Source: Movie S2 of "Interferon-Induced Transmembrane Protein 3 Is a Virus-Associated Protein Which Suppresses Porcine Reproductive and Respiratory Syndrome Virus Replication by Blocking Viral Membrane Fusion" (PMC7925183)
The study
The authors test what IFITM3, an interferon-induced transmembrane protein, does during infection by porcine reproductive and respiratory syndrome virus (PRRSV), using cultured Marc-145 monkey kidney cells and pig alveolar macrophages.

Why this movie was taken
It is one of several co-culture combinations used to follow virus passing between cells. Here both donor and target Marc-145 cells stably overexpress flag-tagged swine IFITM3. Donors were infected with GFP-PRRSV (MOI 0.1, 48 h), mixed about 1:1 with red target cells for 2 h, then the targets were sorted out, plated and kept 12 h before filming. Red: RFP (tomato) marking target cells. Green: GFP made by the virus in infected cells; green plus red (yellow) marks infected target cells. Single panel, time-lapse fluorescence, an image every 5 min for up to 60 h post-infection; no clock or scale bar is visible.

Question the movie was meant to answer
When donor and target cells both carry IFITM3, does the number and arrangement of GFP-positive target cells change over time, and how?

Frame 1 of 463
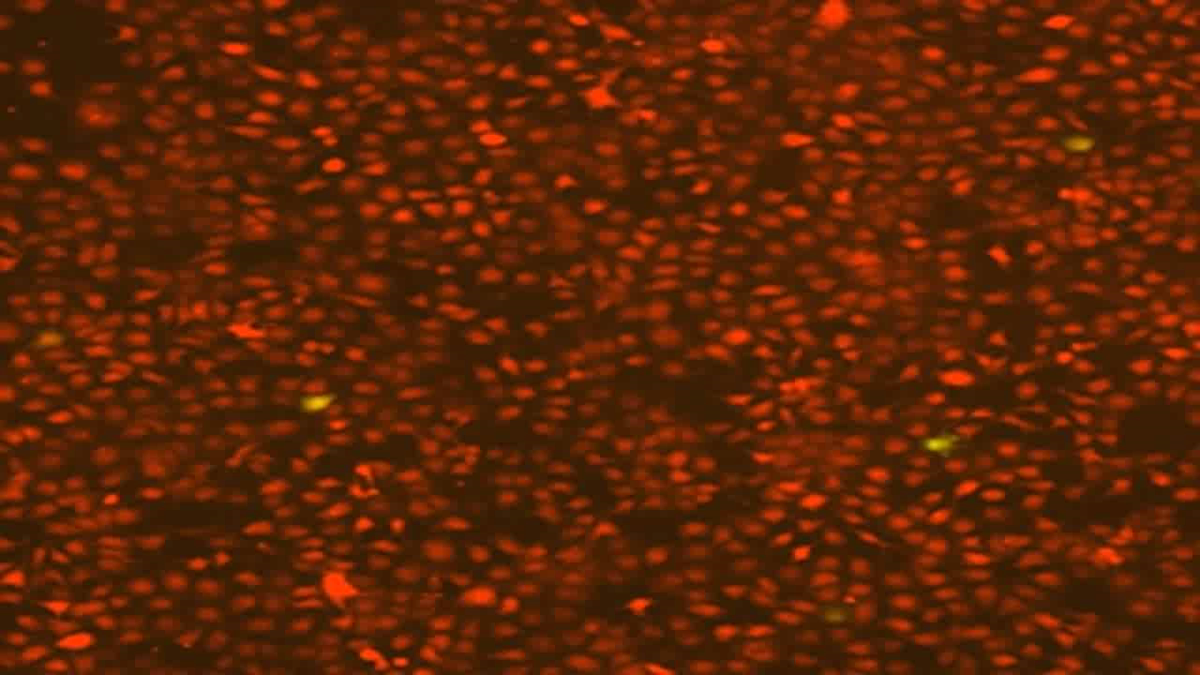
These Marc-145 target cells form a nearly confluent sheet with a few gaps, and infection has taken hold in only a handful of them. In permissive cells, PRRSV is known to enter by endocytosis, using CD163, and to fuse with the endosomal membrane. Its RNA is then copied in the cytoplasm, and new virions bud into internal membranes and leave by secretion. PRRSV can also pass directly between touching cells. IFITM3 sits largely in endosomal membranes, where it hinders fusion of many enveloped viruses, and in other viruses it can enter virions and make them less infectious. Because donors and targets both carry it here, the movie probes whether virus made and received under IFITM3 can still spread.

Tomato marks nearly every cell as a target, at levels that vary from cell to cell. About five cells among many hundreds also carry GFP, so the viral genome is already being expressed in them. Two or three are bright and the others faint, which probably reflects different times of infection or rates of replication. They lie far apart, each among GFP-negative neighbours, as expected of separate founder infections seeded during co-culture. The greenest could be a carried-over donor or a target with weak tomato. Local spread would later appear as GFP-positive clusters around these founders.

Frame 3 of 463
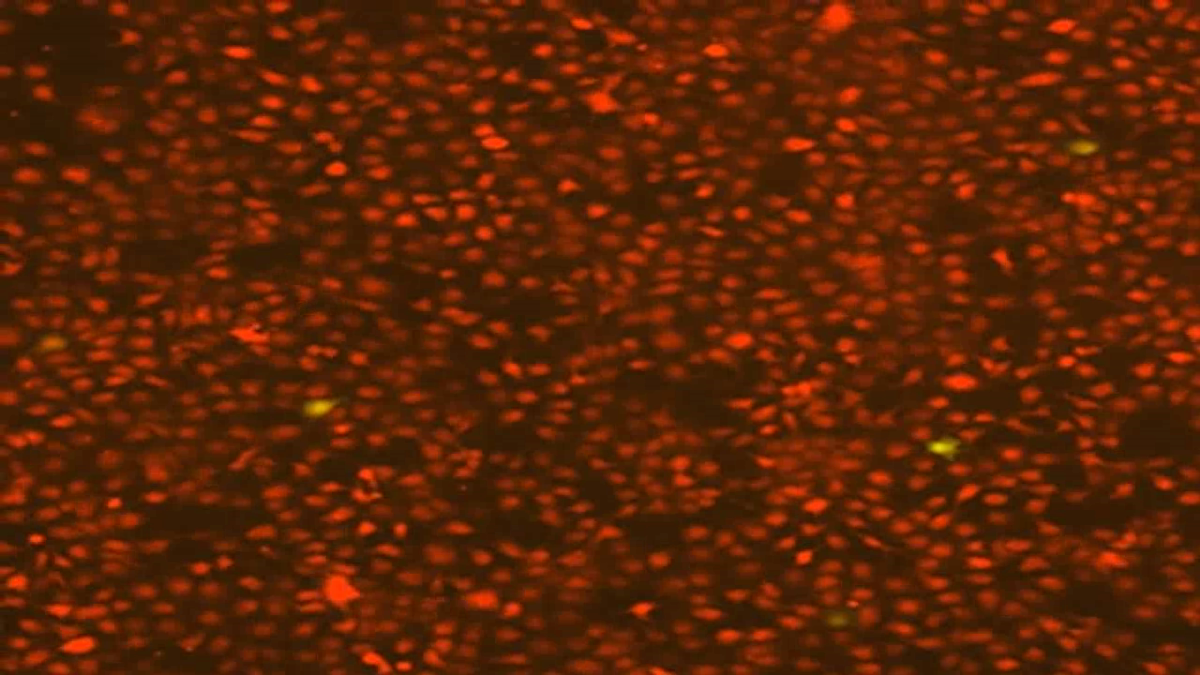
Infection has not visibly spread in these ten minutes. The same five cells carry GFP, two of them clearly brightest, and the targets touching them remain GFP-negative; small brightness differences are within frame-to-frame flicker. The sheet shifts almost as a unit, so this is mostly stage drift rather than migration.

Such stillness says little about IFITM3. A newly entered PRRSV genome must be translated and copied, and its GFP must fold and mature, which takes hours. Neighbours could therefore already hold virus without showing it. The persisting signal in the founders fits ongoing viral expression, but GFP is also stable enough to linger after synthesis slows.

One small, compact, tomato-bright body without GFP appears among the targets near the sheet's left edge and stays. It may be a cell rounding up to divide or die, or a loose cell settling; nothing links it to infection.

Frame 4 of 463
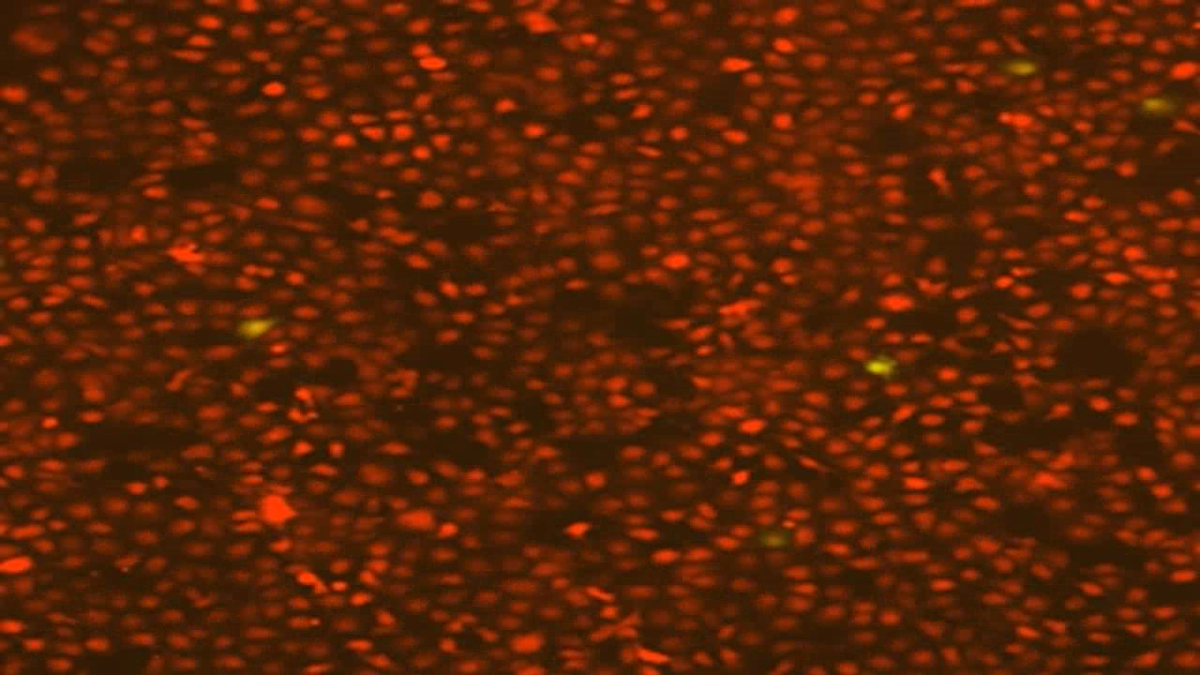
Infection has not gained a new cell in these five minutes, even though another GFP-positive target comes into view at the right. The whole sheet jumps together by several cell widths while neighbours keep their arrangement, so the stage moved, not the cells. Undoing that shift places the newcomer just outside the previous view, and it already carries clear GFP, so it was probably infected hours ago. The faint founder at the left is carried almost out of the field by the same shift, leaving only a sliver of GFP at the border. The visible total stays near five through exchange, not through transmission or loss of infection.

The other four founders keep their places among the same tomato-positive, GFP-negative neighbours. The left-hand bright one looks slightly dimmer, but a change this small over one interval could be focus or flicker and does not show that viral expression is falling. Whether IFITM3 is limiting transfer remains open, and later counts must allow for cells crossing the field's borders.

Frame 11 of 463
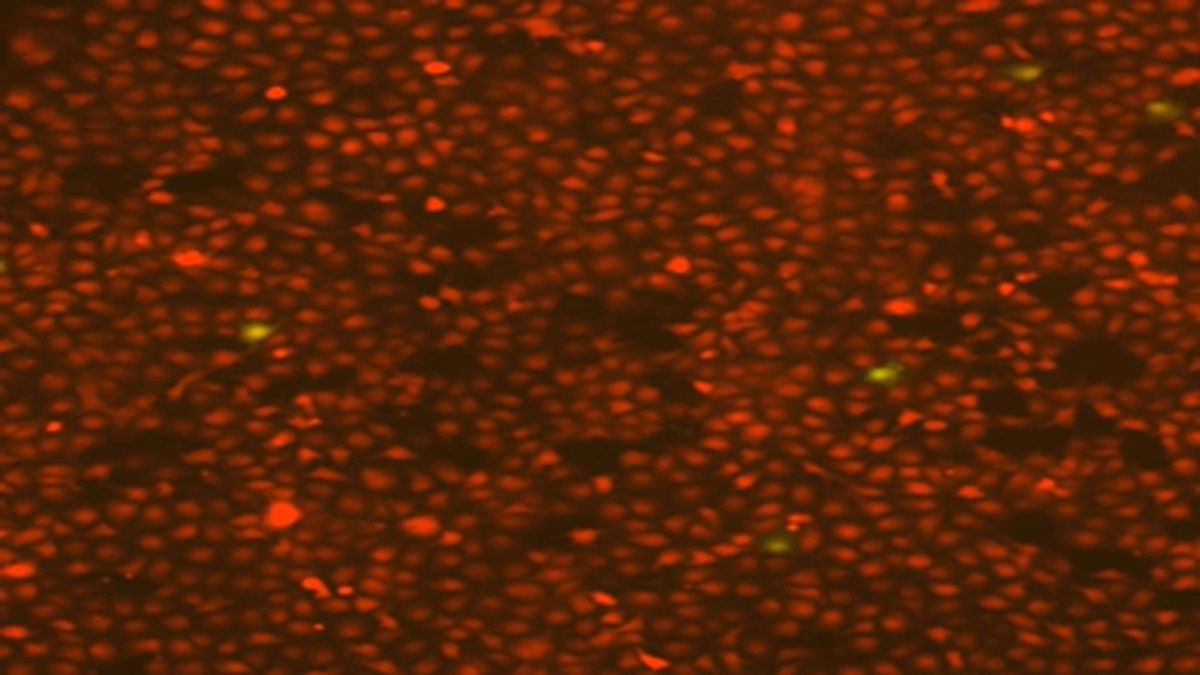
Infection stays confined to its founders over these 35 minutes. The same five GFP-positive targets persist, and no neighbour has switched on viral GFP. A little more of the faint founder at the left border shows as the sheet drifts back by a few micrometres at most, so its stronger GFP edge is not evidence of new expression.

The left-hand bright founder gradually draws in its tapered end while its GFP grows stronger. It is probably still making viral protein, although contraction would also concentrate existing GFP and a focus change could add to the effect. The bright founder in the right half instead looks broader and slightly dimmer, which fits flattening or focus better than falling expression.

Around them, uninfected targets adjust their contacts: several gaps in the sheet become clearer or larger, especially toward the right. These gaps are not centred on GFP-positive cells, so ordinary cell movement and spreading is likelier than virus-induced death. The absence of new positives is still too brief to credit to IFITM3.

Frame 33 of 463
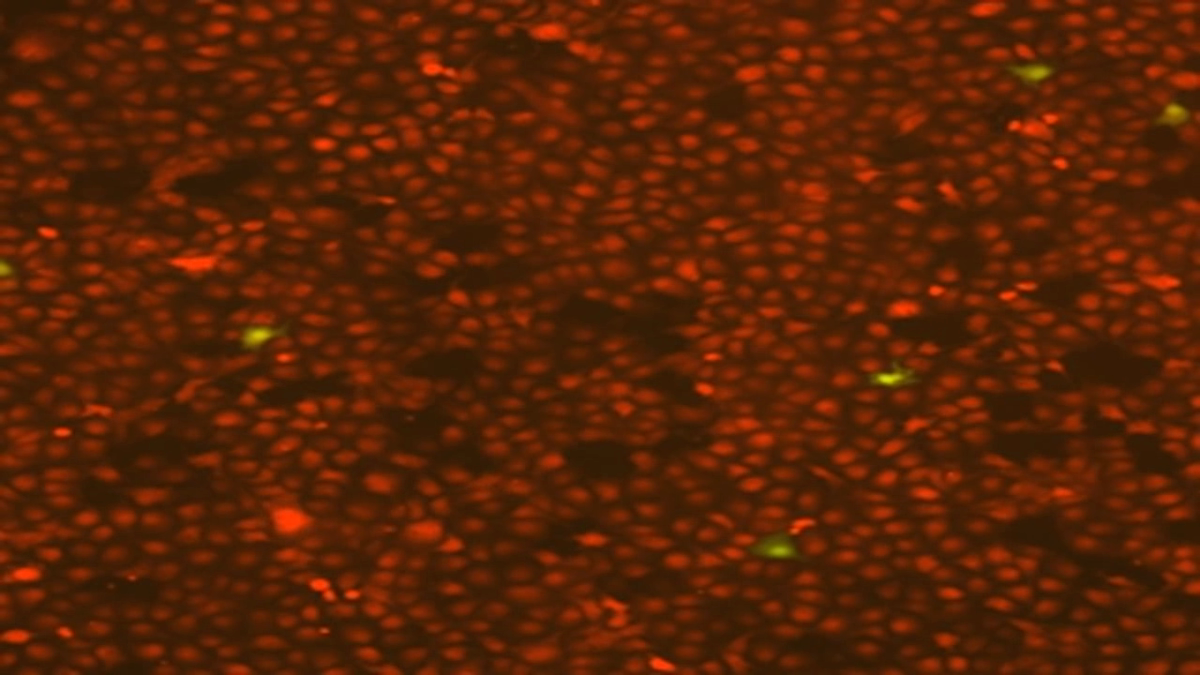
The existing infections deepen over these 110 minutes, but none visibly spreads. GFP rises in several founders, most clearly in the faint one low in the sheet and the one near the upper right, while tomato around them stays level or fades slightly. Brighter illumination alone would not do that. Viral RNA synthesis and translation probably still outpace GFP loss, though sharper focus may add to the gain.

The bright founder in the right half also gains GFP, gradually, and shows irregular processes reaching between its neighbours, so its earlier dimming was not a lasting fall in expression. The processes give it more contact with other cells, but the targets they touch remain GFP-negative. The left-hand founder extends its taper again, so its contraction was reversible rather than the start of death.

Six founders are now visible, the sixth being the one at the left border. IFITM3 has not stopped expression within these cells, but whether it blocks transfer is untested while a new infection could still be silent.

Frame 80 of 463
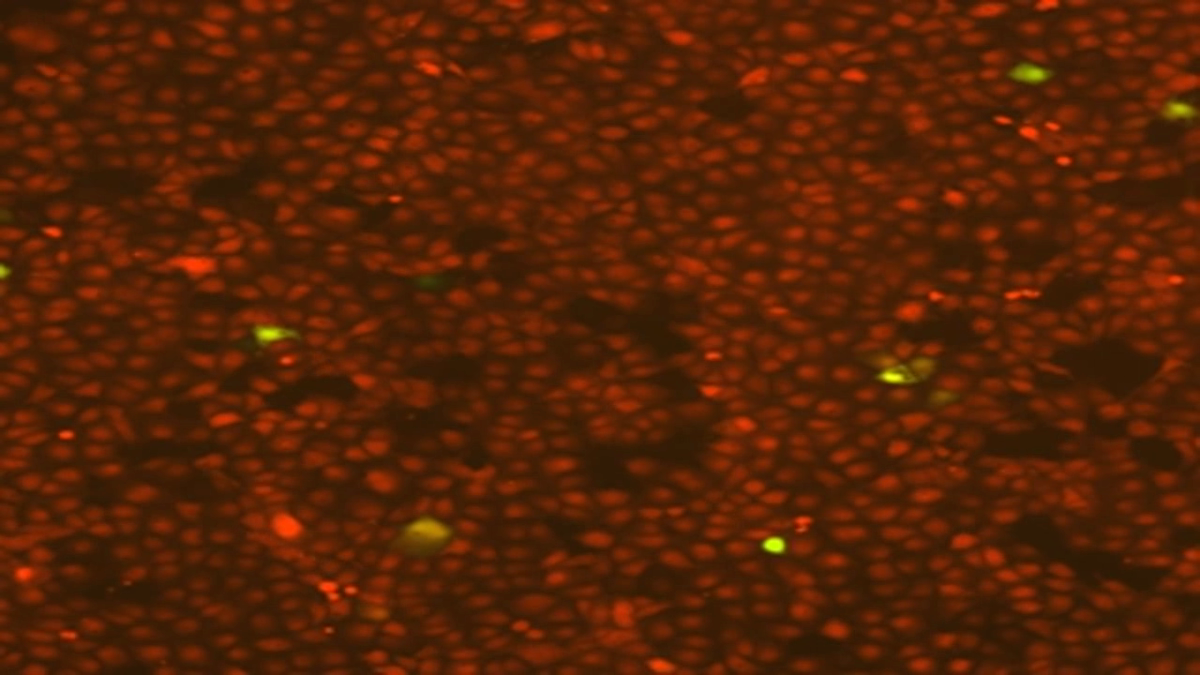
Infection now appears in new targets, so IFITM3 in both donors and targets does not completely block it. Over about four hours, two or three cells touching or close to the right-half founder switch on viral GFP, making the first cluster. They come on gradually and at different strengths, one still faint, as expected if virus reached them hours earlier. Direct passage through contacts, including the founder's processes, would explain this, but so would virions released nearby.

A large target low in the left half, tomato-positive and GFP-negative before, turns on GFP with no visible infected neighbour. A faint cell in the upper left half, also isolated, begins to follow. These are probably slow infections from co-culture, or infections by free virus.

The low founder contracts from a spread, tapered cell into a compact, intensely GFP-positive body. It stays so for about two hours without dividing, favouring virus-induced rounding, perhaps early death, over mitosis. Contraction would concentrate its GFP. The other founders keep expressing.

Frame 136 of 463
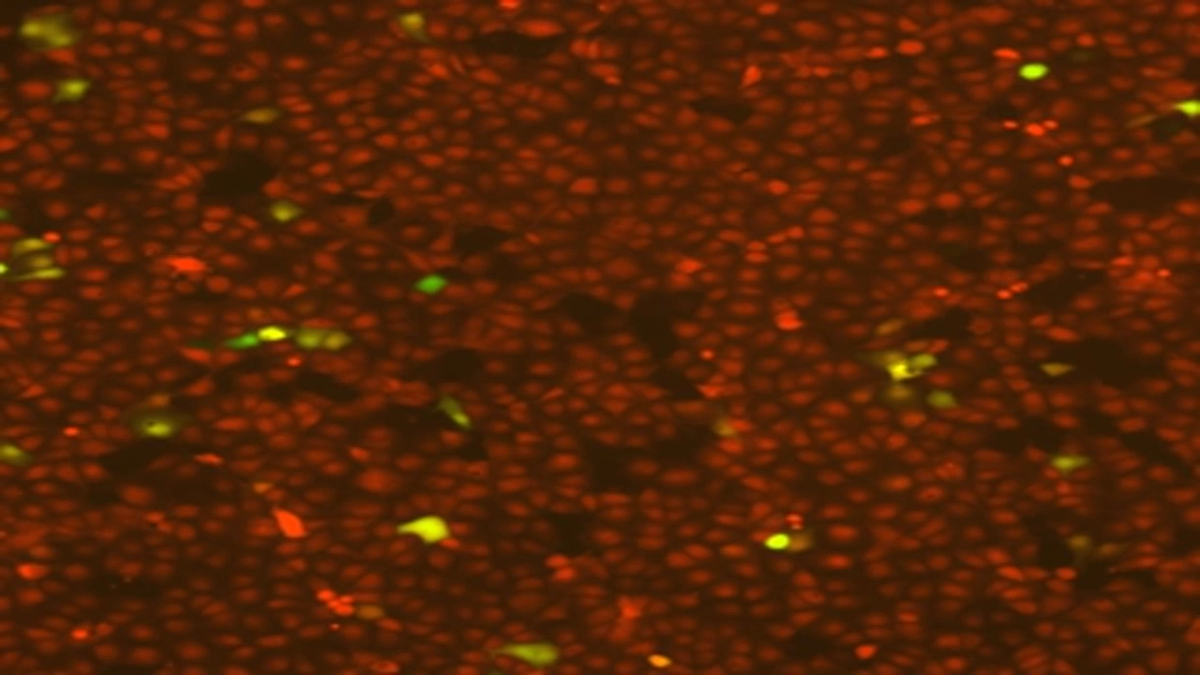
Infection accelerates over these 4 h 40 min: GFP-positive cells rise from about ten to roughly thirty, so shared IFITM3 still permits transmission. Its strength cannot be judged without a control.

The left-hand founder gains a GFP-positive neighbour on one side, then a pair on the other. The border founder acquires a small group, and a faint neighbour appears beside the compact low founder. These clusters fit local passage, through contact or nearby release. Many other targets turn on GFP singly, especially in the left half, with no visible infected neighbour. Free virions, probably from a completed replication round, would explain them, though delayed co-culture infections could too. Each brightens over hours, as expected of accumulating viral protein.

The upper-right founder also becomes compact, while the low one stays compact and bright, so its rounding was not rapid lysis. The isolated upper-left cell I grouped with the targets shows little tomato, as does the left founder's first neighbour; either could be a carried-over donor or a weak-tomato target.

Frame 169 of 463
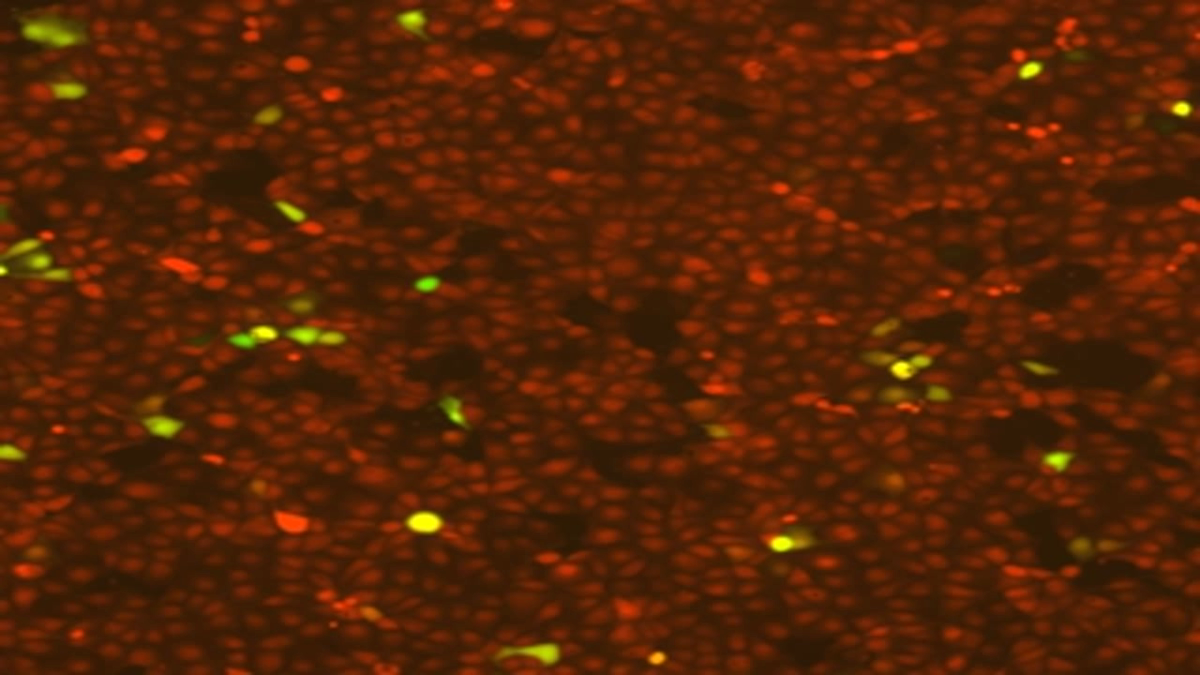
Infection now deepens more than it widens. Over 2 h 45 min most GFP-positive cells brighten, including the pair beside the left founder and the low founder's neighbour, so the last wave is accumulating viral protein under IFITM3. Only a few faint positives join. The clearest lies just above the left founder's pair and strengthens steadily, enlarging that cluster by contact or nearby release. The slower gain may be a pause between replication rounds, but the interval is short.

The large isolated target low in the left half draws in its taper and becomes a compact, bright oval, roughly 6 to 11 hours after its GFP appeared. The cell at the right border also retracts its process, leaving a gap. Both repeat the earlier founders' rounding and suggest late infection disrupts adhesion, though neither has visibly lysed.

Beside a gap in the upper left, a GFP-negative target rounds and becomes two bodies, probably by mitosis, so the sheet still grows and supplies new hosts.

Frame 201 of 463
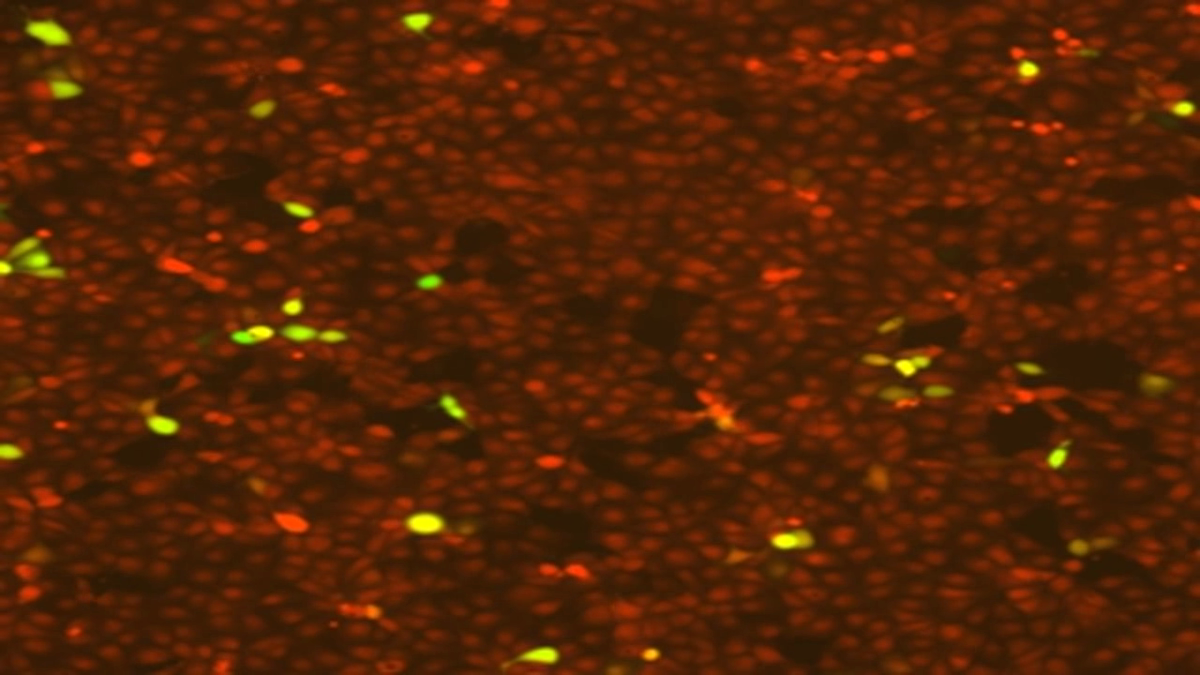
Infection again gains few cells over these 2 h 40 min, so the slowdown now spans more than five hours. The clearest newcomer is a target beside the large gap near the right border, whose GFP rises gradually. A faint signal also appears next to the large rounded target low in the left half, possibly local passage from it. The right-half cluster brightens without clearly adding members. The slowdown could reflect the wait between replication rounds or restriction by IFITM3; this movie alone cannot separate them.

Infected cells keep changing shape. The target above the left founder's pair brightens steadily, then condenses into a compact body within about an hour. Just right of centre, a faintly GFP-positive target contracts abruptly, within about 10 minutes, and over the next hour tomato-bright neighbours gather into a star-shaped clump with it. Its contraction probably pulls on attached cells; fusion or death is possible, but neither is resolved. Tomato and GFP both intensify there, so crowding may explain more than new viral synthesis.

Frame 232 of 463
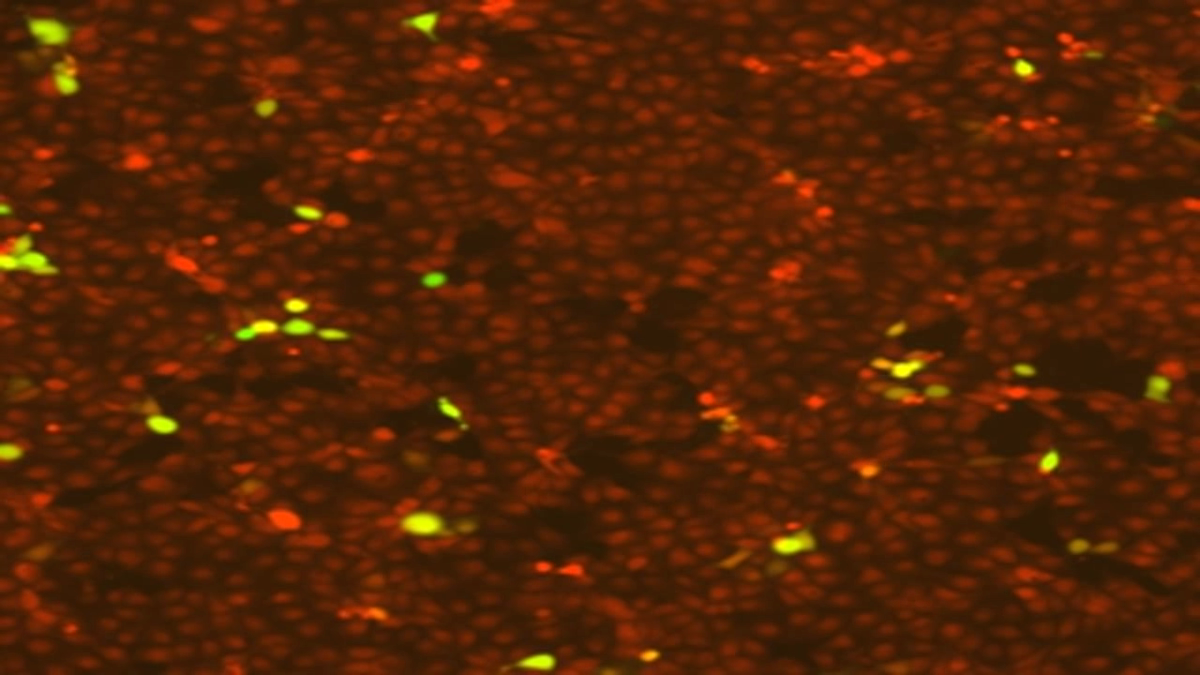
Infected cells now begin to be lost, while spread dwindles to a few weak newcomers. The compact, bright cell at the upper right border holds its GFP for about 70 minutes, then loses it all within 20, and its tomato falls in the same frames. GFP turnover is too slow for that and would not take tomato with it, so membrane rupture and leakage of cytosol is likeliest. Detachment is possible, but its neighbours barely shift, so stage drift is not. What stays beside it, a faint GFP patch and a weakly positive cell that has contracted to a small body, was there before. Its end could release virus locally, though nothing nearby turns on yet.

Other infections advance toward rounding. The newcomer beside the large right-hand gap brightens and condenses, and a faintly positive target below the right-half cluster abruptly contracts in about 30 minutes. The border group draws together, and a small tomato- and GFP-positive body appears against the second upper-left infected cell, either a new infection or a fragment.

The star-shaped clump loosens into small pieces, favouring contraction and death over lasting fusion. Two targets, one left of centre and a thin one between the right-half cluster and the large gap, become weakly GFP-positive without brightening much. The first wave is therefore tailing off rather than wholly ended, and death begins to offset gains, so counts alone understate transmission.

